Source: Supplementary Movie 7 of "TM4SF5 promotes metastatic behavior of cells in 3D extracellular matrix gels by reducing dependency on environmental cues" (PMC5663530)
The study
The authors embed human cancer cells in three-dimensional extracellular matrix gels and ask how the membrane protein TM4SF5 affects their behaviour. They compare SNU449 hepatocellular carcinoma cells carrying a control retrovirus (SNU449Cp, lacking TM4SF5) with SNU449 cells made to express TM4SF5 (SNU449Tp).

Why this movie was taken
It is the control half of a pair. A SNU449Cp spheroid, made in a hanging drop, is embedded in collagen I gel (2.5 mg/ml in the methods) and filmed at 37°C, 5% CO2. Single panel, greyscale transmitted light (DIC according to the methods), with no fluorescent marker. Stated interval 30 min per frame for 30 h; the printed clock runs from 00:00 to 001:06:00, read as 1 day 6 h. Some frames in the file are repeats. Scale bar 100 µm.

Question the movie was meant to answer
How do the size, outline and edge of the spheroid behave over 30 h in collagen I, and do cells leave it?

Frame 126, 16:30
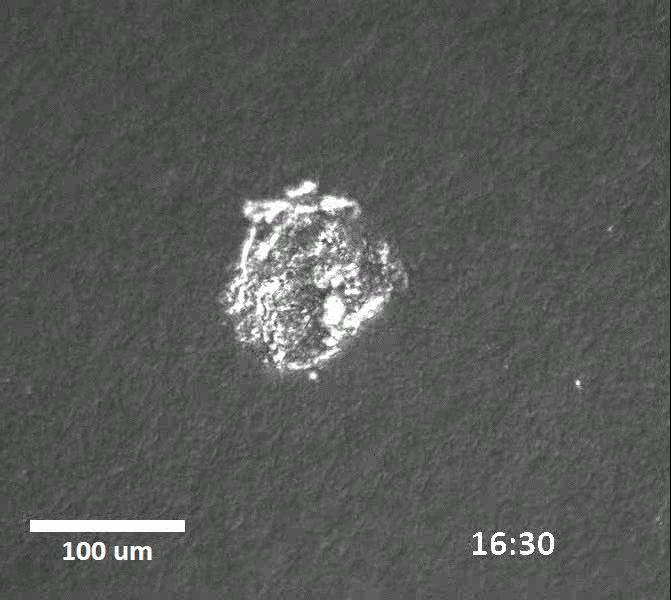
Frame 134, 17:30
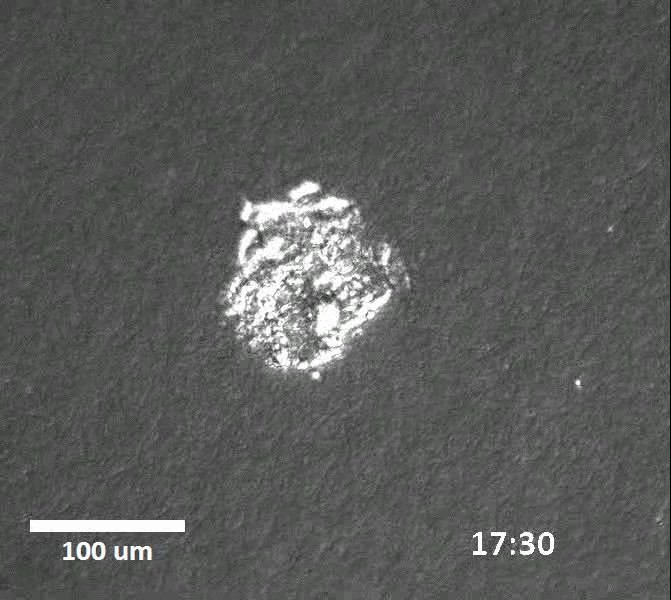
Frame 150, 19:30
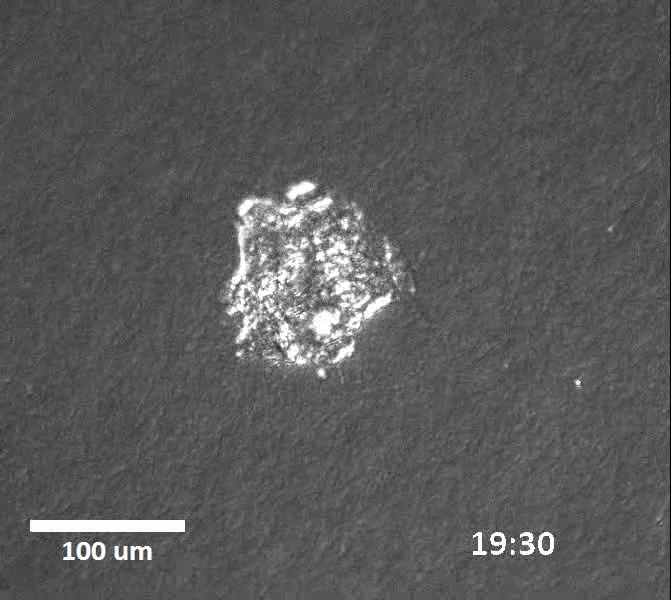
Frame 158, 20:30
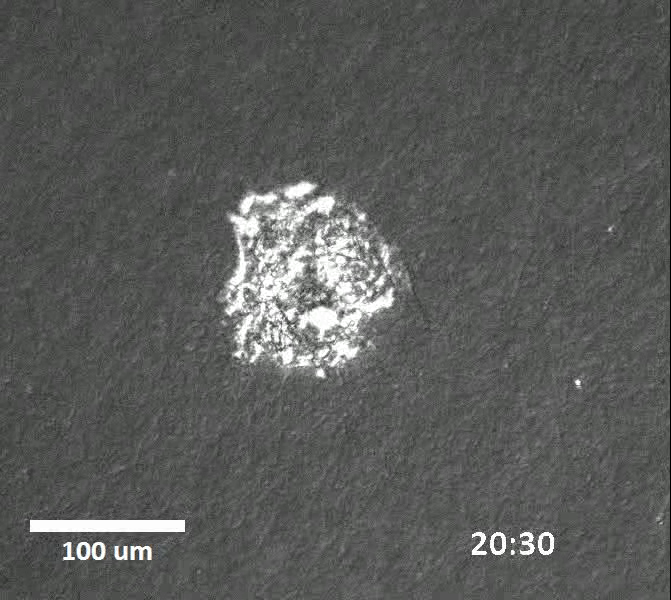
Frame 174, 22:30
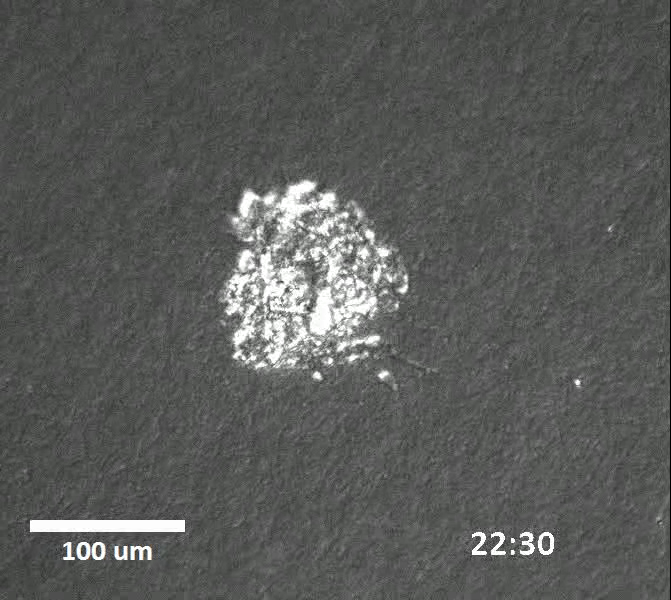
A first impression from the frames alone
One rounded, highly refractile body about 20 µm wide travels inside the cluster, parks beside the later breakout site, and stays rounded for about 11-12 h. Seen: a large bright body, distinct by 14:59, moves along the inner side of the lower rim toward the end opposite the knobbly cells. I estimate about 20-25 µm between 14:59 and 18:30. It then stays nearly still until about 26:30, becoming teardrop-shaped at 22:30, and opens into a curved band by 27:00. The matrix-directed process appears at the nearby lower flank from 21:00. Established knowledge: normal mitotic rounding usually lasts about an hour, so simple mitosis is unlikely. Inference: it could be a motile cell inside the mass, an arrested mitotic or dying cell, or a cell engulfed by a neighbour. If it is one cell, cells are moving inside the cluster hours before any enters the collagen. The earlier notes reported only a shift of about 5 µm and did not join these stages into one trajectory.

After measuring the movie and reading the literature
Bright rounded body shifts inside a tumour cluster
In one ball of liver-cancer cells without TM4SF5, one bright body about the size of a cell shifts 15-23 µm among its neighbours in 3.5 hours and then stays put for at least 4 more hours; it is probably one cell changing places, but without any label its identity is untested.

Two limits come first. No label or z-stack exists, so whether the body is one living cell could not be tested; and the check on its identity to 26:30 came out weak. Everything below rests on 1 body in 1 cluster.

The cluster is the control, SNU449Cp: its images match that row of Fig 5E. By 15 h a compact, brilliantly white body about 14-19 µm across is distinct inside it. Between 14:59 and 18:30 it shifts 15-23 µm along the inner side of the lower flank, and 26 of 27 tracking runs are consistent when played backwards. Stage drift and bulk rotation do not explain it, since gel background and cluster centre hold still and nearby patches move in different directions. Among 253 reliable 3.5-h patch-windows over the whole movie, the body is the only one reaching 16 µm. The transit is real.

The halt is secure to 22:30, 4 h. Then the body becomes a teardrop, joins a long band, looks two-lobed, and a compact body reappears slightly lower by 24:30. Joined across that gap, only 3-7 of 9 runs stay consistent. So one body for 7.5 h is supported; 11-12 h is not. The link with breakout is weak: the first process starts about 20 µm away with tissue between, and the emerging cell lies 30-45 µm away.

The likeliest reading is one rounded cell changing places, moving or being pushed, about 50 %. A dying cell carried by others, overlapping cells, or a cell inside another remain possible. Long rounding settles little: bright round SNU449Cp cells last at least 11 h in 20 of 249 tracks in Movie 1 but 0 of 163 in Movie 6.

Against calling such moves common here, the other spheroid, Movie 8, shows none (0 of 424 windows, maximum 9.1 µm), though its compression may hide movement. There is no second control spheroid movie.

The source passages, Fig 5 and Supplementary Fig 5 report outgrowth, not interior movement, although the body can be seen in the 18 h still. The nearest paper I opened tracked labelled cells inside MDA-MB-231 and MCF10A spheroids in collagen at 6.2 and 9.2 µm/h, similar to the 4-6.5 µm/h here. What is left as new is one unlabelled example in an SNU449Cp cluster. It shows that the inside of this control cluster is not frozen; who moved, and why, is open.

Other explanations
1. Dead or dying cell carried by its neighbours: about 20 %. For: bright, compact, long-lived. Against: changes to teardrop and band rather than fragmenting. The paper's absence of caspase activation is for HCC827 spheroids, not these. Not excluded.
2. Different cells brightening in turn, or a focus effect: about 15 % for the 14:59-18:30 transit; about 45 % for joining the parts before and after 22:59-24:00. Against for the transit: 26 of 27 runs backward-consistent, match 0.78-0.94 at each step. For: no z-stack, saturated pixels, weak whole-track consistency (3-7 of 9).
3. Entosis (cell inside cell): about 7 %. For: stages of about 1, 7, 3, 3 and >24 h in MCF7, with exit in 4 of 13; entosis in Hep3B after Rnd3 silencing. Against: no vacuole or host nucleus visible.
4. Prolonged mitosis or mitotic arrest: about 6 %. For: confinement delays mitosis in spheroids. Against: no drug; no clear pair of daughters.
5. Bulk rotation or stage drift: about 2 %; background and centroid fixed, patches moving in different directions.

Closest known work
Nearest, opened at passages: PMC10350096, labelled single cells tracked inside MDA-MB-231 (80 cells) and MCF10A (70 cells) spheroids in collagen before invading; 0.103 and 0.154 µm/min in controls. Same: cell movement inside collagen-embedded spheroids, at a similar speed. Left as new: only the example in one SNU449Cp cluster, with a shift followed by a halt. PMC12950161 (not opened) has the same title.
PMC11665421 (opened at passages): solid-, fluid- or gas-like spheroids classified by end-point shape. PMC8564056 (not opened, abstract): material phases inside breast spheroids.
PMC5624876 (opened at passages) and PMC10787830 (opened at passages): entosis timing, not in collagen-embedded spheroids. PMC3848935 (opened at passages): mitotic delay in confined spheroids.
PMC4673294 (opened at passages): colon-cancer spheroids in the same kind of assay; outbound dissemination only in the passages read.

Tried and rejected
Gel-speck tracking failed: the window missed the speck in most frames; background registration replaced it. Inscribed-disc counting did not isolate the body. Peak-track length is not distinctive: 14 h in Movie 7, but 14.5 and 10.5 h in Movie 8. Continuity to 26:30 was tested by backward tracking and came out weak. A start at 10:29 was rejected. The claim that such moves are frequent here was tested over the whole of both spheroid movies and failed: only the body reached 16 µm. Searches on dead-cell transport, SNU449 interior movement and long mitosis gave nothing closer.

